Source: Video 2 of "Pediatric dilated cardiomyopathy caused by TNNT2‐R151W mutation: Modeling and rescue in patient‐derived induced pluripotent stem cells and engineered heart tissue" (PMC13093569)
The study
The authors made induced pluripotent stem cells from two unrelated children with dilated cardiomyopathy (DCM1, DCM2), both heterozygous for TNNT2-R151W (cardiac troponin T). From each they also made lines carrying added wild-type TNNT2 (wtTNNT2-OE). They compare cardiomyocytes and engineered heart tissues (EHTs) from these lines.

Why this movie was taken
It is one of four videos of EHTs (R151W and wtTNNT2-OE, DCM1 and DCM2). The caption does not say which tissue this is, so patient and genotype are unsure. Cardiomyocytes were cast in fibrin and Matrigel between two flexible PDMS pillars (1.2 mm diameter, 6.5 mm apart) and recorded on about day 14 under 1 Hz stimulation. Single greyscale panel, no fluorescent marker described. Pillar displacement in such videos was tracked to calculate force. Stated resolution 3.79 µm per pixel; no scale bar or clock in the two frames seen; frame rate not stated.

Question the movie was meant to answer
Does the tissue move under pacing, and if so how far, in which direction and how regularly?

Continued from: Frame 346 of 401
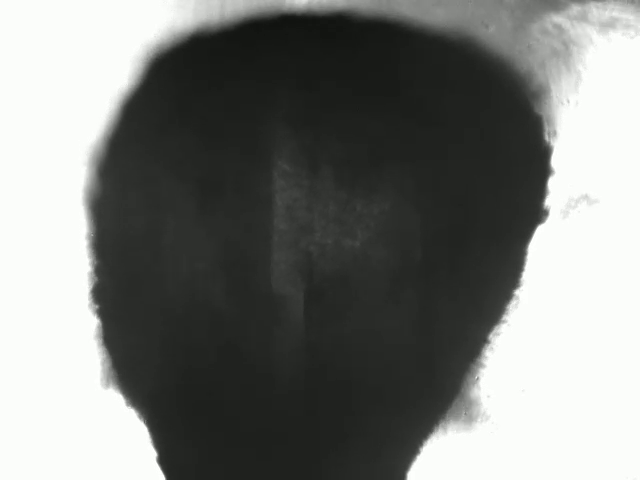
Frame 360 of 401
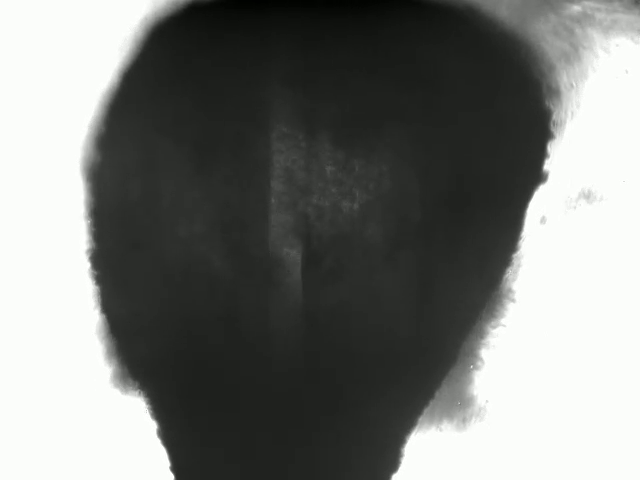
The tissue completes most of its relaxation, with the bent pillar probably restretching the strip as cross-bridges detach. The bulb recoils quickly until about frame 353, then creeps through frame 360. The shoulder bump and inner texture return by about 8–9% of the bulb's width, which with the 2–3% already recovered roughly cancels the 11% peak. The fast phase ends about 200 frames after its counterpart in the fourth beat, so relaxation timing, like the peaks, fits a period near 40 frames and shows no sign of slowing. Calcium removal has therefore probably stayed steady.

The fringe speck barely moves at first, then drifts outward by about 2% and continues steadily while the dense body is nearly still. It now lags in recoil as well as shortening, which supports a soft matrix dragged by the body or surrounding fluid. A particle uncovered beside the shoulder sits about 1% of the bulb's width further outward than before this beat, so it is probably loose material carried by the moving tissue or fluid. It cannot serve as a fixed mark; the faint material beyond it, which returns to the same place, can. The next onset should come near frames 371–373.

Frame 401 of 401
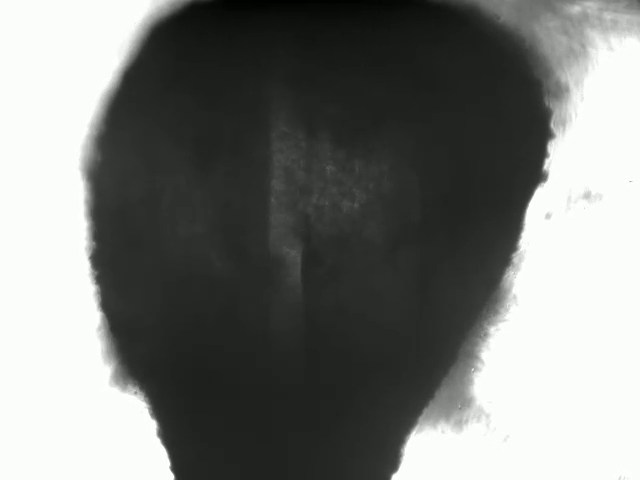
The tissue completes one last full beat and ends the movie at rest. It is still until frame 370, then the shoulder bump and inner texture shift inward by about 5% of the bulb's width by 374 and 11% by 381. About a quarter is recovered by 387, over four fifths by 394, and almost all the rest by 401. Activation therefore arrived on time again, and calcium removal probably let the pillar restore resting length as before.

The fringe speck lies furthest inward near frame 387, after the body has reversed, and has not quite settled by 401, again suggesting viscous drag. The loose particle beside the shoulder moves slightly further outward, whereas the faint material beyond it comes back to its place, arguing against stage drift.

Overall, this end moves along the long axis by a steady 10–12% of bulb width every 40 frames, through ten beats with no skipped one. Capture at 1 Hz is likely but unproven from this tissue alone, and genotype remains unresolved.

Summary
The engineered tissue works as a small muscle pulling against a spring. Coupled cardiomyocytes shorten together, presumably as calcium binds troponin and lets myosin engage actin; this end is drawn inward, and the elastic pillar restretches the strip as calcium is cleared. The tissue rested until about frame 10, then completed ten beats, peaking near frames 22, 62, 102, 142, 182, 222, 262, 302, 342 and 382, with none skipped. Each beat took about 11 frames to shorten, 12 or so for fast recoil, then a slow tail that faded into rest. Peak size varied by only about 3% between beats, and the body returned to the same resting position each time, with no visible fatigue or lasting shortening. If each beat answered one 1 Hz pulse, 40 frames is one second and the movie lasts about ten seconds. Beside the body, a nub on the flank fringe thinned from about frame 121 and was gone by 241, while the fringe's lower foot stayed almost in place and argues against stage drift.

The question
Answered for movement, and mostly for pacing. This end travels along the strip's long axis toward the unseen pillar and back, by about 10–12% of the bulb's width, roughly 0.2 mm if the stated pixel size applies to this video. Rest in frames 1, 121 and 401, and partial shortening in frames 55 and 294, show the direction. The beats come 40 frames apart, to within about a frame of uneven or repeated video frames. Two of the three companion videos, showing other tissues, beat at the same 40-frame period. Heart tissues left to beat spontaneously vary in rate and show some irregularity (PMC8828044), so a shared period makes capture by a common pacemaker very likely. There is still no stimulus marker or stated frame rate to prove that it is 1 Hz. The third companion, which moves only slightly, repeats about every 35 frames, so it was either not following that pacing or was recorded differently. Only one end is seen, so total shortening and force cannot be given. This tissue and one companion move far more than the other two, but nothing in the videos says which genotype each carries.

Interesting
First, the bulb slides with almost constant width, but not quite as a rigid block: in every beat its middle moves about a tenth further than the part nearer the neck, so the bulb itself probably shortens by 3–4% along the axis. Tissue around the pillar may therefore contract too, rather than serve only as an anchor. I am moderately sure, because the dark interior has little texture; whole-tissue strain mapping with sarcomere staining would test it.

Second, the flank fringe appears soft and poorly coupled: a speck in it reverses after the body (near frame 387, after a peak near 382), the nub disappears, and a loose particle beside the shoulder drifts over several beats. This could mean cell-poor matrix that adds drag and sheds under cyclic load. The lag is fairly clear, its cause uncertain; bead tracking and fibrin and cell staining, or trimming the fringe, could separate matrix drag from fluid flow.

Third, the tissue comes almost to rest before each beat, with only a faint outward creep of under half a percent of the bulb's width still running, suggesting relaxation reserve at this rate. I am confident of the near-rest, not its cause. Pacing at 2–3 Hz with calcium imaging, in matched R151W and wtTNNT2-OE tissues, would show whether incomplete relaxation appears earlier in one genotype. In isolated guinea pig cardiomyocytes, the troponin T variant R131W reduced shortening and slowed relaxation (PMC7473929), which makes relaxation a sensible place to look.

